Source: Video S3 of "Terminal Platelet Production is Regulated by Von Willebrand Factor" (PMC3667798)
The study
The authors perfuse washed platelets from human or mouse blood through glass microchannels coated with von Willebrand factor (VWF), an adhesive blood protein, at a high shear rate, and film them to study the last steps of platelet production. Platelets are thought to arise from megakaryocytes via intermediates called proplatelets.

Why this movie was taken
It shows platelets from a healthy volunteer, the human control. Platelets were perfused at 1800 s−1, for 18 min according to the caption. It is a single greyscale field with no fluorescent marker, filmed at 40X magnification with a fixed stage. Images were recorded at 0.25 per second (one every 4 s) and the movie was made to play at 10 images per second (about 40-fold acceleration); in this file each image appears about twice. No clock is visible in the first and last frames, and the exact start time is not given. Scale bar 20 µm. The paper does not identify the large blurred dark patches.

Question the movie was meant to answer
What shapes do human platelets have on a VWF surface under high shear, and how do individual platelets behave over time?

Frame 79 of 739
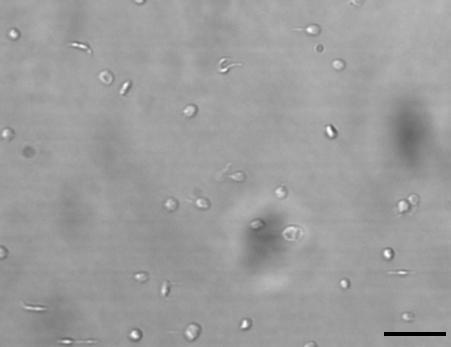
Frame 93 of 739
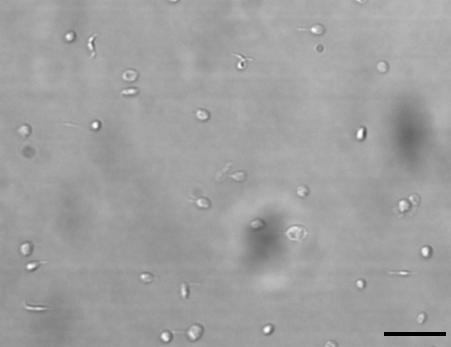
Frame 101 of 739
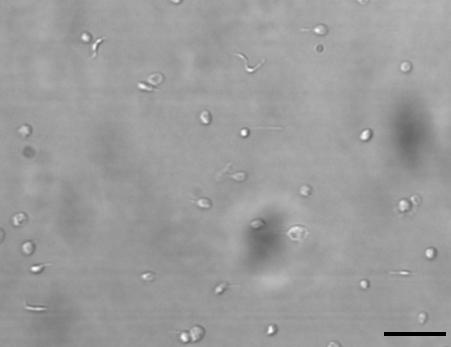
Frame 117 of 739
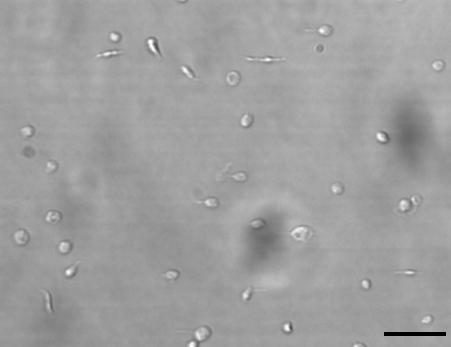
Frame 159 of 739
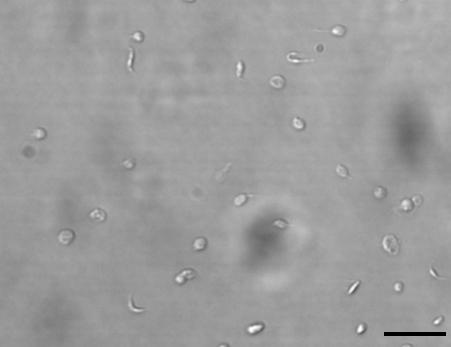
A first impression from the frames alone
A 14 µm strand twice closes into a ring of platelet size. The strand forms a ring about 5 µm across near frame 85 and again near frame 169, reopening each time within tens of seconds. A 14 µm contour closed end to end gives a circle of about 4.5 µm, so the whole cell length roughly matches the ring, which also matches a face-on platelet. The notes read this as winding around an anchor. An alternative is that the cell has a preferred circular state set by a coiled microtubule bundle like a marginal band, and drag repeatedly pulls it open. In other work preplatelets convert between discs and elongated forms, so ring-to-strand switching here would be a possible mechanical version of that. The two-armed loop at frame 93 shows a folded strand rather than a filled disc, which favours simple folding.

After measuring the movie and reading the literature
A platelet strand curls into loops and reopens
One thin 14 µm human platelet strand dragged by flow curls into a ring twice and reopens, and one mouse strand does so once; sticky points holding the strand are the likeliest cause but were not tested, and the paper already says that such a strand 'folds like a knot, then unfolds'.

What cannot be settled comes first: the movie has no stopped flow, no tubulin label on this cell and no block of adhesion, so the cause of curling is untested.

The event is real. One human strand, about 13-15 µm long when straight, curls twice in the upper lane. First it becomes a hook, a small tailed loop, an open spiral ring (frames 83-89), a tight loop with two crossing arms (91-99), and a straight strand by 113. Later a hairpin becomes an oval at 167-171 and is open at 173. The central bulge is followed through, so no second cell has taken its place. In the Vwf-/- mouse movie one strand also forms a ring, frames 80-84, and opens at 85. That makes 3 events in 2 strands. Two shorter strands in the human movie bent without closing in the images sampled. The wild-type mouse movie was sampled by eye without finding one, which is no test, as the automatic search missed known rings.

Is there a preferred circular state? Circle fits cluster: 7 of 8 ring images lie within 3.8-4.4 µm. That is compatible with built-in curvature, but any strand of this length joined end to end gives about the same size. Against it are the smaller tailed and crossed loops, the oval, the overlapping ends, bends in both directions and long straight spells. The first reader's refuting criterion is therefore only partly met, and the idea is unsupported rather than disproved.

Pinning fits better. In both human events a strand tip stays roughly in place, through the opening in one (167-173) and from ring to crossed arms in the other (83-99). Against a simple version, that first tip later slides, the closure at 165-167 comes with a shift of the whole strand, and the mouse tip was not measured. That VWF bonds hold the tip, and that drag bends the strand, is inference.

The authors saw the folding. Their Video S3 legend points to an elongated platelet in the upper field in the first 18 s that 'folds like a knot, then unfolds'. Fig 7B shows similar straight, S-shaped and hairpin poses, and Fig 2D shows open curved tubulin bundles in mouse strands. Left as new are ring size, tip positions and one mouse repeat. Real-time durations are unsafe, as sibling clocks advance about 1.3 s per frame instead of the stated 4 s. Other literature was seen only as search openings.

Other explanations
(a) Preferred circular state or built-in curvature from a coiled microtubule bundle, pulled open by drag. For: full rings cluster near 4 µm in both episodes; one strand curls twice; discoid platelets have tubulin rings (Fig 2, Fig 7C). Against: any 13-14 µm strand joined end to end gives about that size, so the clustering hardly discriminates; smaller tailed and crossed loops, an oval, and overlapping ends; bends in both directions and long straight states; open straight or curved tubulin bundles in Fig 2D, in mouse cells. About 15%.
(b) True conversion of strand to disc. For: size near a face-on platelet, blurred contrast at 85-87. Against: hollow centre, free end at 83-89, crossed arms at 91-99. About 3%.
(c) A second cell replacing or overlapping the strand, or focus artefact. Against: the central bulge is followed through. The fixed dot beside the second ring is separate debris. About 1%.
(d) Active bending by the cell. Not testable here. About 6%.

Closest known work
PMC3667798 (source; opened) is the nearest paper opened: same movie and, by position and time, same event in words ('folds like a knot, then unfolds'). Left as new: ring size, tip positions and one mouse repeat only.
Seen only as abstract openings in search, not opened: PMC5860797 (ring-shaped marginal band coils on activation; discs, not strands); PMC7614665 (preplatelet fission; no ring under flow in the opening seen); PMC4790857 (bends of microtubules from transient pinning in epithelial cells; different object). Reversible disc-barbell preplatelet conversion is recalled, not tested.

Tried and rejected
Automatic skeletons failed on curled images; only open-strand values were kept. The closed-hole search found only frames 81 and 83 of the known rings and not the S1 ring, so its negative for S2 is discarded; an earlier version returned nothing. The face-on platelet control was scattered, 2.9-5.4 µm, so 'platelet size' is not established by it. One zoom picture was blank. My first draft leaned on varied ring diameters; the circle fits vary little for full rings, so that argument is narrowed. Absolute durations were dropped because the frame interval is uncertain.

